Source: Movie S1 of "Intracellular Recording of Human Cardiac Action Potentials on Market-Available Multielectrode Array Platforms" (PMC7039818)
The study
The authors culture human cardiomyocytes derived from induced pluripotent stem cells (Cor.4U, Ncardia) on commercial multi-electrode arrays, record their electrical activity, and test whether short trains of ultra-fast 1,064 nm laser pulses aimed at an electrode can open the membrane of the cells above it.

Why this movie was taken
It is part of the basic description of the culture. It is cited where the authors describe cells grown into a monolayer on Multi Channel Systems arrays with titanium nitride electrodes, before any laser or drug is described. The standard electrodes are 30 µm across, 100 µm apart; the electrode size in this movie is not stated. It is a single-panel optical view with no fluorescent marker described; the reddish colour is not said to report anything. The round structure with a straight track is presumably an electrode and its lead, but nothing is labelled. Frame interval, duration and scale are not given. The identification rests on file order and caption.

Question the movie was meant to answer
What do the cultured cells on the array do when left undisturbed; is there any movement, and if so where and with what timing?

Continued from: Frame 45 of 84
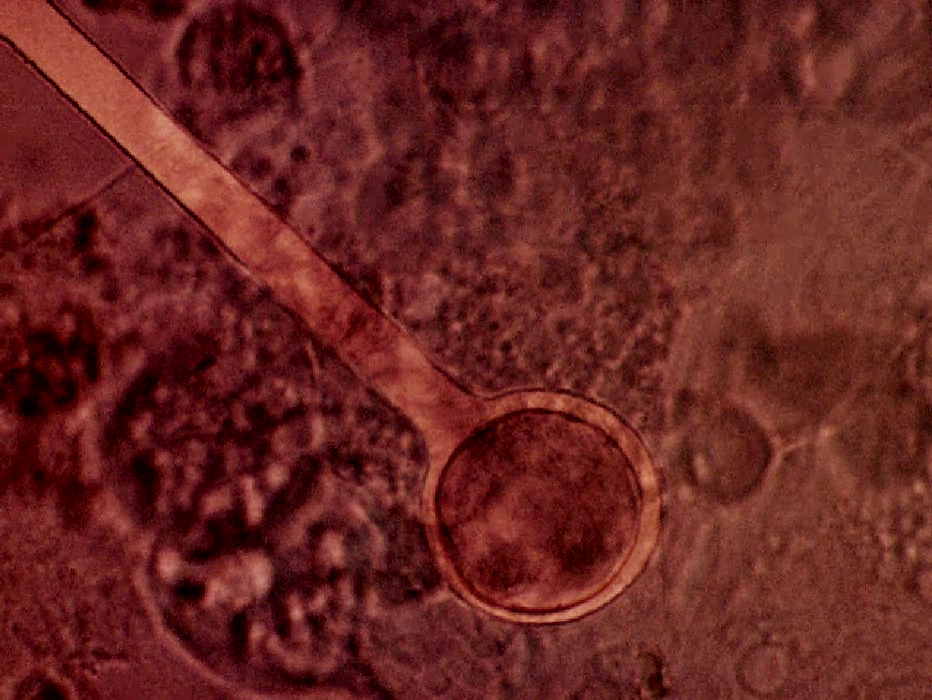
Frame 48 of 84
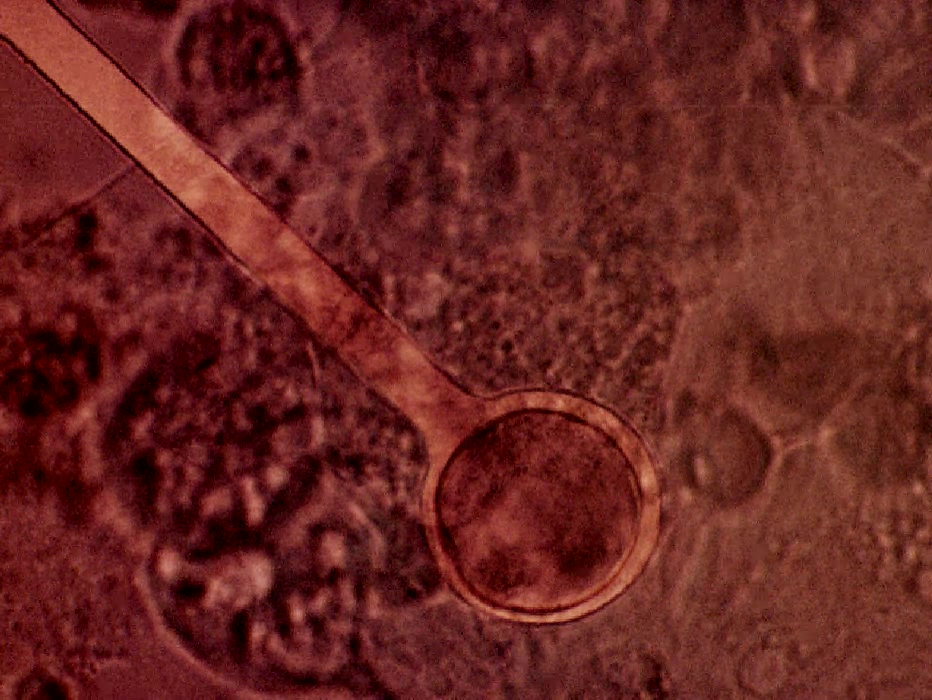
The third contraction goes on to its peak. Frame 46 repeats frame 45, but by frame 48 the far cleft has moved on to about 7% of the electrode's width, and the layer between lead and cleft has doubled its shift. The granular cytoplasm beside the electrode also shifts further, its granules moving together by nearly 2% of the electrode's width, so that region is carried or contracts with the rest.

The flat strip beyond the rounded cell now makes most of its own movement, away from the cleft, and the rounded cell and the cells over the electrode turn to follow it. The thin border below the cleft is visible again, as at the two earlier peaks.

Cross-bridges are probably near their greatest engagement while cytosolic calcium is high, balanced by stretched neighbours and by attachments to the rigid array. The opposing pulls leave the cells between the two regions under tension, but force itself is not seen. Recoil on the cleft side should follow first if this beat repeats the others.

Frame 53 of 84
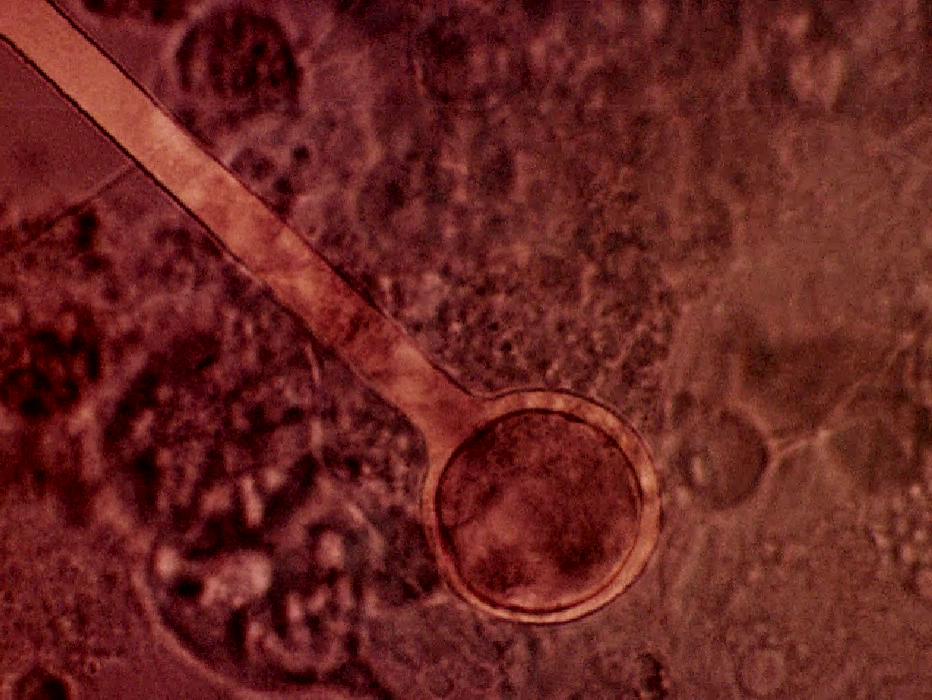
The third contraction relaxes in the same order as before. The far cleft starts back after frame 48 and by frame 53 has given up about four fifths of its displacement, toward the lead and the electrode side. The layer between lead and cleft and the granules at the rim follow and are about halfway home. The flat strip beyond the rounded cell holds its maximum from about frame 49 to 52 and only then begins to return, with the rounded cell and the cells over the electrode. The large last step follows a repeated frame, so its speed cannot be trusted to better than a frame.

On the cleft side shortening is half undone about eight frames after it was half developed, in this beat as in the others. That would fit calcium being cleared at a similar rate each time. The true plateau is in the cells flanking the electrode, where neighbours that have let go no longer oppose the pull, or where contraction simply lasts longer. Regions are mechanically linked, but which generate the force is unresolved.

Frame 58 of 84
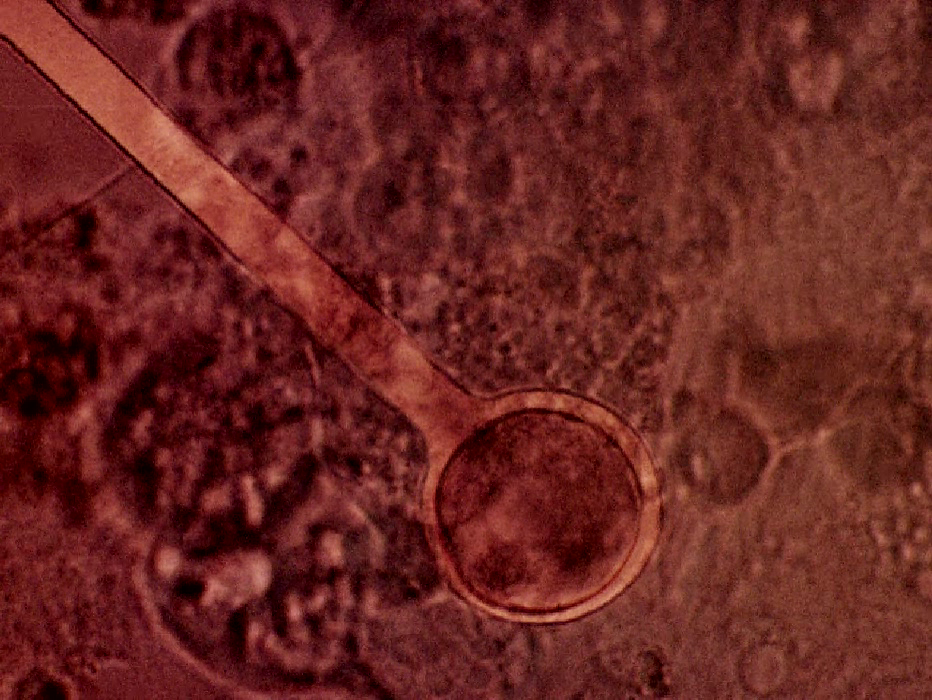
The last part of the sheet recoils while the first is already home. The far cleft needs only a small further shift and settles by about frame 56. The flat strip beyond the rounded cell makes its main return over these frames, from about 4% of the electrode's width to almost nothing, and the rounded cell, the cells over the electrode and the granules at the rim follow it home. The coarse masses swing gently back as well.

All three beats have now shown this order, with the flanking cells returning about two to three frames after the cleft side. Most of the force has probably gone, leaving the last cross-bridges to detach while strained attachments recoil against viscous drag.

The repeatability argues for fixed differences between regions, in activation time, contraction length or mechanical load, and against chance. If pacing holds its interval of about 19 frames, the next pull should come near frames 63 to 64, after a short quiet stretch of probable slow diastolic depolarisation.

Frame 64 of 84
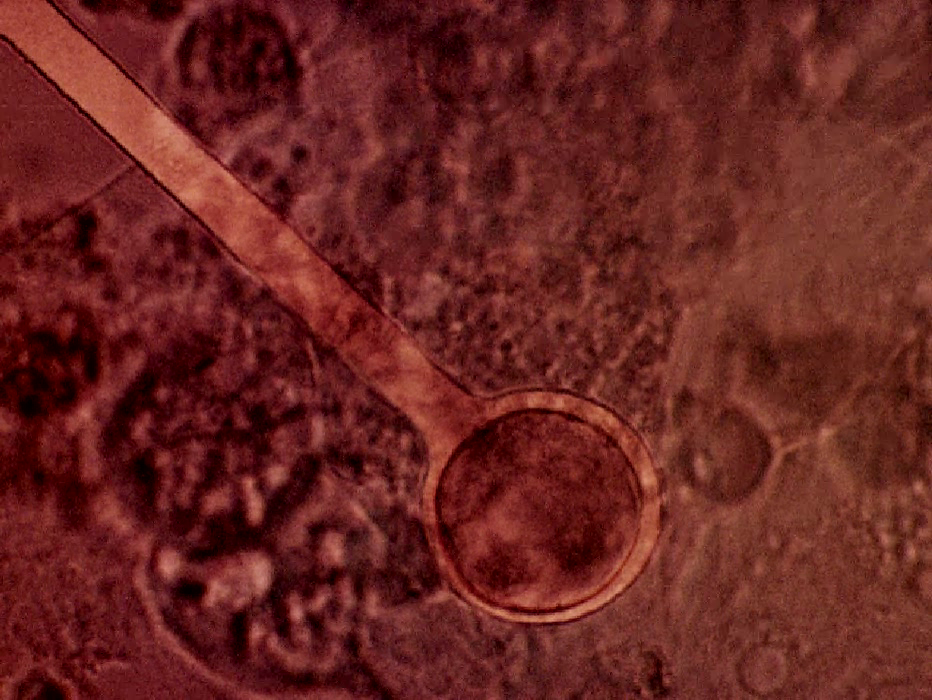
The sheet contracts a fourth time, on schedule. It rests to frame 62; the far cleft starts to move at frame 63 and by frame 64 has covered about two thirds of its travel, away from the lead and from the electrode. The layer between lead and cleft and the granular cytoplasm move the same way by smaller amounts, including granules near the rim. The rounded cell and the coarse masses shift slightly, and the flat strip beyond the rounded cell is just setting off in its own direction.

The pulls are half developed at about frames 6, 26, 45 and 64, so three intervals average 19 frames and agree to about one frame, roughly 5% of a cycle. The timing was predicted from earlier beats, which strengthens the case for a stable pacemaker, probably with pacemaker current and calcium cycling bringing the same cells to threshold each time. Where it lies is unknown: regions do move in a fixed order, cleft side first, but a mechanical lag need not follow the electrical one.

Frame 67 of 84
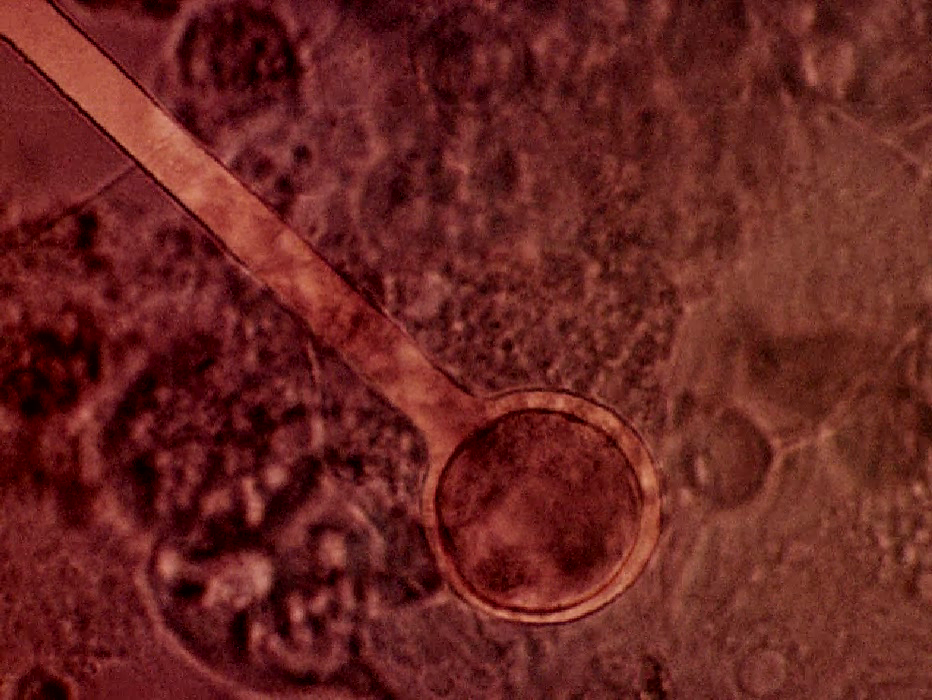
The fourth contraction continues to its peak. Over these three frames the far cleft moves on from about two thirds to full displacement, and the layer between lead and cleft and the granular cytoplasm each about double their shift. The granules move together, so the layer by the rim takes part. The flat strip beyond the rounded cell makes most of its excursion now, away from the cleft, with the rounded cell and the cells over the electrode following.

As at each earlier peak, the thin border below the cleft comes into view, and the bright edge of the cleft nearer the lead looks narrower and steeper than at rest. Both would fit cells that thicken and tilt as they shorten, though a focus change at a moving edge could contribute.

The sheet is thus pulled in two directions from a zone near the dark flat cell and the rounded cell. Calcium is probably high and cross-bridges widely engaged, but which side pulls harder cannot be told from displacement. Recoil on the cleft side should begin within a frame or two.

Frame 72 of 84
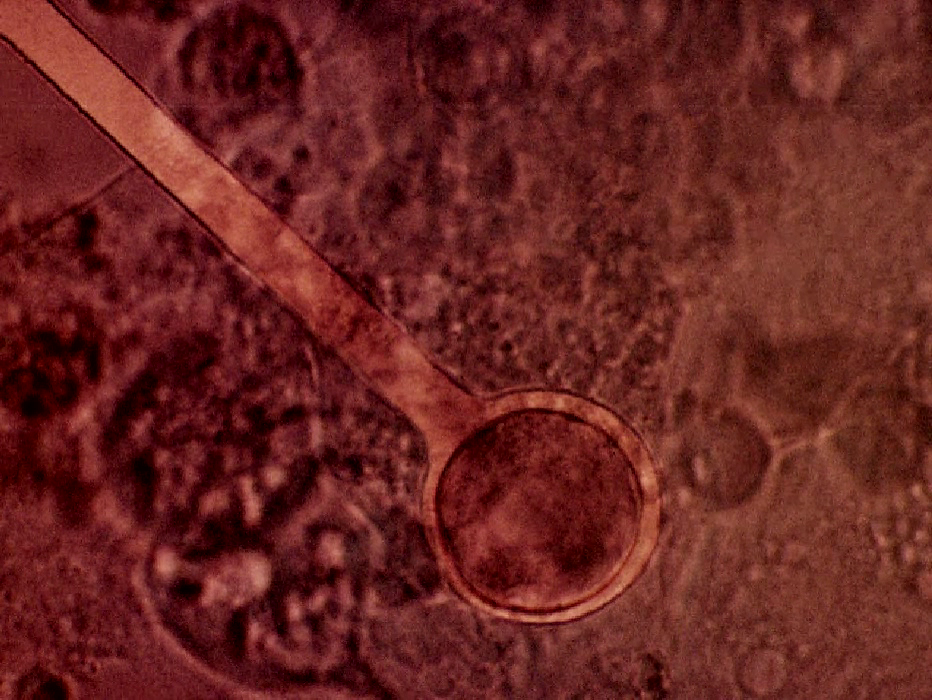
The fourth contraction relaxes, again with the cleft side leading. The far cleft starts back after frame 68, which repeats frame 67, and recoils steadily over the next four frames, toward the lead and the electrode side, until about a third of its displacement is left. The layer between lead and cleft and the granules at the rim have given back about half. The flat strip beyond the rounded cell keeps nearly its full shift to about frame 70 and is only starting to return; the rounded cell peaks at frame 70. The coarse masses swing slightly past their resting place.

A steady recoil would fit calcium falling progressively and cross-bridges detaching over several frames, with stretched cytoskeleton and attachments pulling the cells back. The cleft's edge nearer the lead also becomes broader and rounder, so the cells probably change thickness or tilt as tension falls, though defocus could contribute.

The coarse masses move with contrast well preserved, so their small motion is real; it shows attachment to beating tissue, not contraction of their own.

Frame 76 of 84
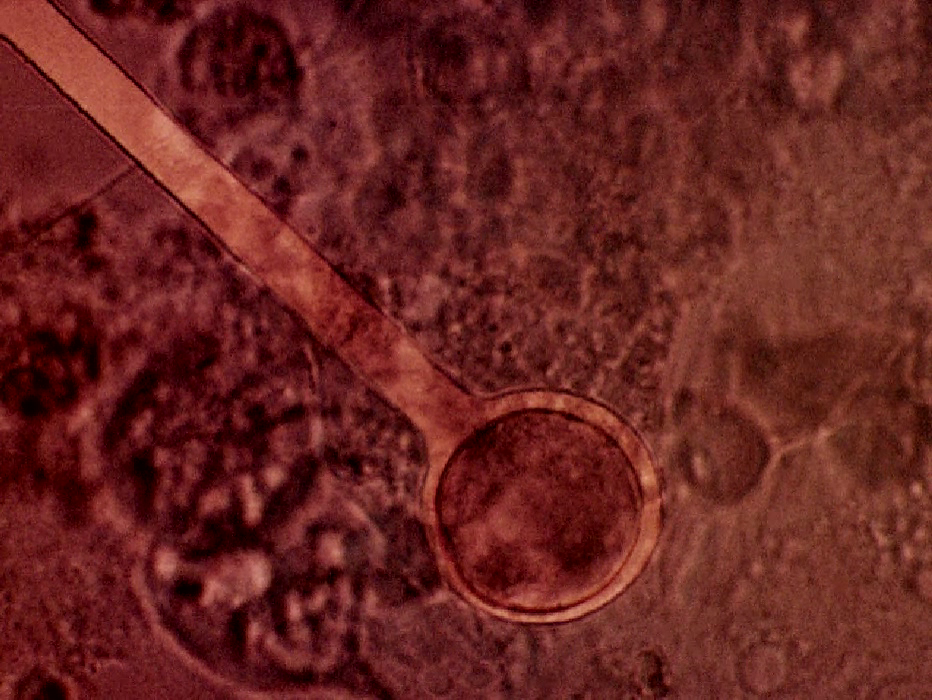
The fourth relaxation runs its course across the sheet. The far cleft gives up most of the third of its shift that was left and approaches rest. The flat strip beyond the rounded cell recoils fastest now and is home by frame 76, with the rounded cell, and the cells over the electrode are close behind. The granules at the rim and the layer between lead and cleft ease back by the remaining amount. The coarse masses are still slightly past their resting place.

Twelve to thirteen frames after the pull began, most cross-bridges have probably detached, leaving stretched cytoskeleton and attachments to recoil against viscous drag. Residual calcium could still be falling, but movement alone cannot separate active decay from passive creep.

The order of recoil matches the three earlier beats, so the regional differences are a stable feature of this sheet. If the pacemaker keeps its interval of about 19 frames, these cells should rest for a few frames, probably depolarising slowly, until a fifth pull near frames 82 to 83.

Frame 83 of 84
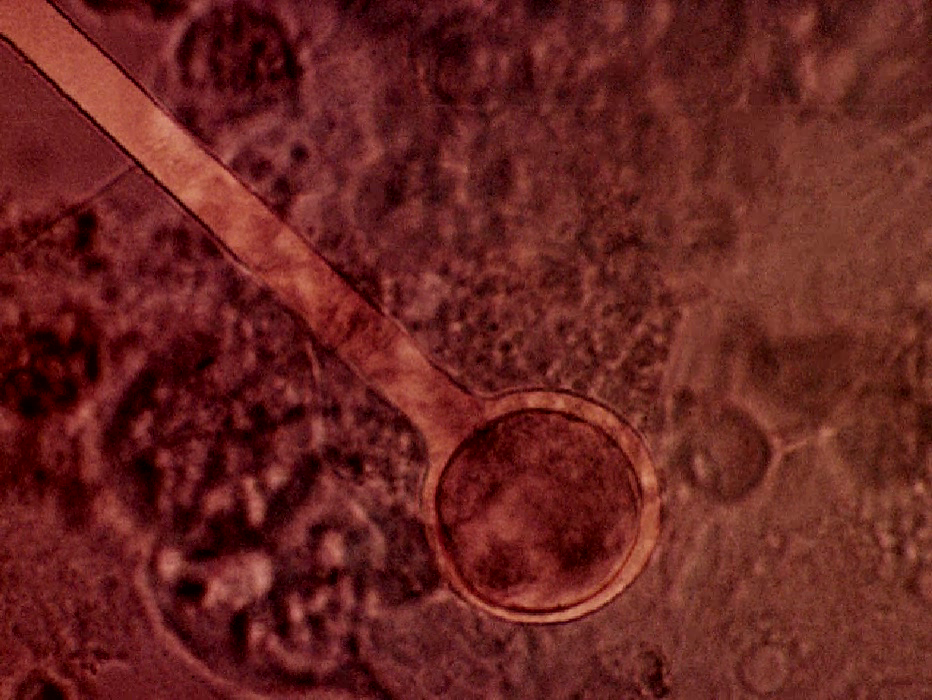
The sheet contracts a fifth time, as predicted. After the last recoil it is nearly still from about frame 79 to 81; the far cleft begins to move at frame 82 and at frame 83 is a little over half displaced, away from the lead and from the electrode. The layer between lead and cleft, the granular cytoplasm by the rim, the rounded cell and the coarse masses shift less, in their usual directions. The flat strip beyond the rounded cell has barely started.

The pulls are half developed at about frames 6, 26, 45, 64 and 83, so four intervals average 19 frames, each within about a frame of that and without drift. Undisturbed, these cells therefore beat steadily, which fits a stable pacemaker repeatedly depolarising to threshold and releasing calcium. Whether it lies here or in coupled cells out of view, and which cells pull, remains unresolved. The rate per minute cannot be read from this movie alone, and one remaining frame cannot show this beat's recoil.

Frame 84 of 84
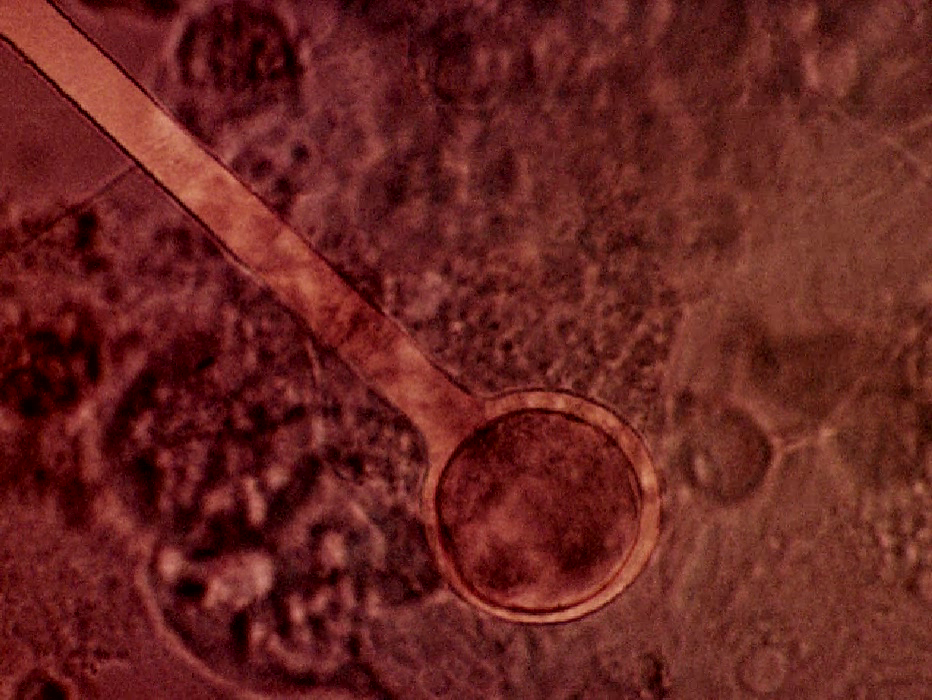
The movie ends with the fifth contraction still building. In this last step the far cleft moves on to nearly the displacement of earlier peaks, the layer between lead and cleft and the granular cytoplasm each about double their shift, and the flat strip beyond the rounded cell starts its delayed slide away from the cleft. The thin border below the cleft is faintly reappearing. Calcium is probably still rising or high, with cross-bridges engaging.

Left undisturbed, then, the whole visible layer beats regularly: five pulls about 19 frames apart, the first four each rising over three to five frames, recoiling over a longer time and leaving about five frames of rest. Motion is large toward the cleft and along the flat strip, smaller in the granular cytoplasm, the rounded cell and the cells over the electrode, and smallest in the coarse masses. That fits self-pacing cardiomyocytes with intact excitation-contraction coupling, though voltage and calcium were not seen. The sites of pacemaking and force generation remain unresolved, as does whether the least mobile regions contract themselves.

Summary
Human iPSC-derived cardiomyocytes are known to pace themselves: the membrane drifts to threshold, an action potential triggers calcium release, sarcomeres shorten, and calcium clearance lets them relax. In this movie the whole visible layer moves rhythmically. Five pulls are half developed at about frames 6, 26, 45, 64 and 83. On the side of the far cleft each of the first four rises over three to five frames, peaks, and starts back within about a frame or two, being half undone seven to eight frames after it was half developed. The cells flanking the electrode and lying over it move in a different direction, away from the cleft, peak about one to four frames later and return last. Then the sheet rests for about five frames. The fifth pull is still building when the movie ends. The faster rise and slower return fit rapid calcium release followed by slower clearance, though neither calcium nor voltage was seen. The electrode rim and lead stay in place, so the motion is in the tissue and not stage drift.

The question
The cells beat spontaneously. Four intervals average 19 frames, each within about a frame. Frames 22, 43 and 62 show rest, 9, 28, 48 and 67 the peaks, and 13, 33, 53 and 72 the recoil. "Where" is answered well: displacement is about 7% of the electrode's width at the far cleft, 5% in the flat strip beyond the rounded cell, 2 to 3% in the layer between lead and cleft, about 2% in the rounded cell, granular cytoplasm and cells over the electrode, and about 1% either way in the coarse masses. The beat rate is not given here. In the paper's companion movie beats recur every 18 to 19 frames, and a burst of light at frame 148, presumably the laser at the captioned 5 s, implies about 30 frames per second; if this movie has the same frame rate, the cells beat about 90 to 95 times a minute. Pacemaker site and electrical spread are not answered.

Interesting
First, the sheet pulls apart in two directions, with a probably stretched zone around the dark flat cell and the rounded cell. I am confident of the motion, not of which cells generate force. Traction force microscopy with calcium imaging would show it.

Second, the regions follow a fixed order, cleft side first. This could be conduction, a longer contraction near the electrode, or mechanical release. On rigid surfaces, monolayers contract heterogeneously despite identical action potentials (PMC9299844), and contraction can start at several sites although excitation spreads one way (PMC7511828), so motion alone cannot map activation. Simultaneous electrode recordings would separate these.

Third, the coarse masses move slightly, first one way and then the other. They are attached to beating tissue but may be dying, non-muscle or simply thick; troponin, connexin-43 and viability staining would tell.

Fourth, a thin border below the cleft appears near each peak and vanishes at rest, probably because cells thicken or tilt as they shorten. Focus change is an alternative; confocal imaging across a beat would test it.

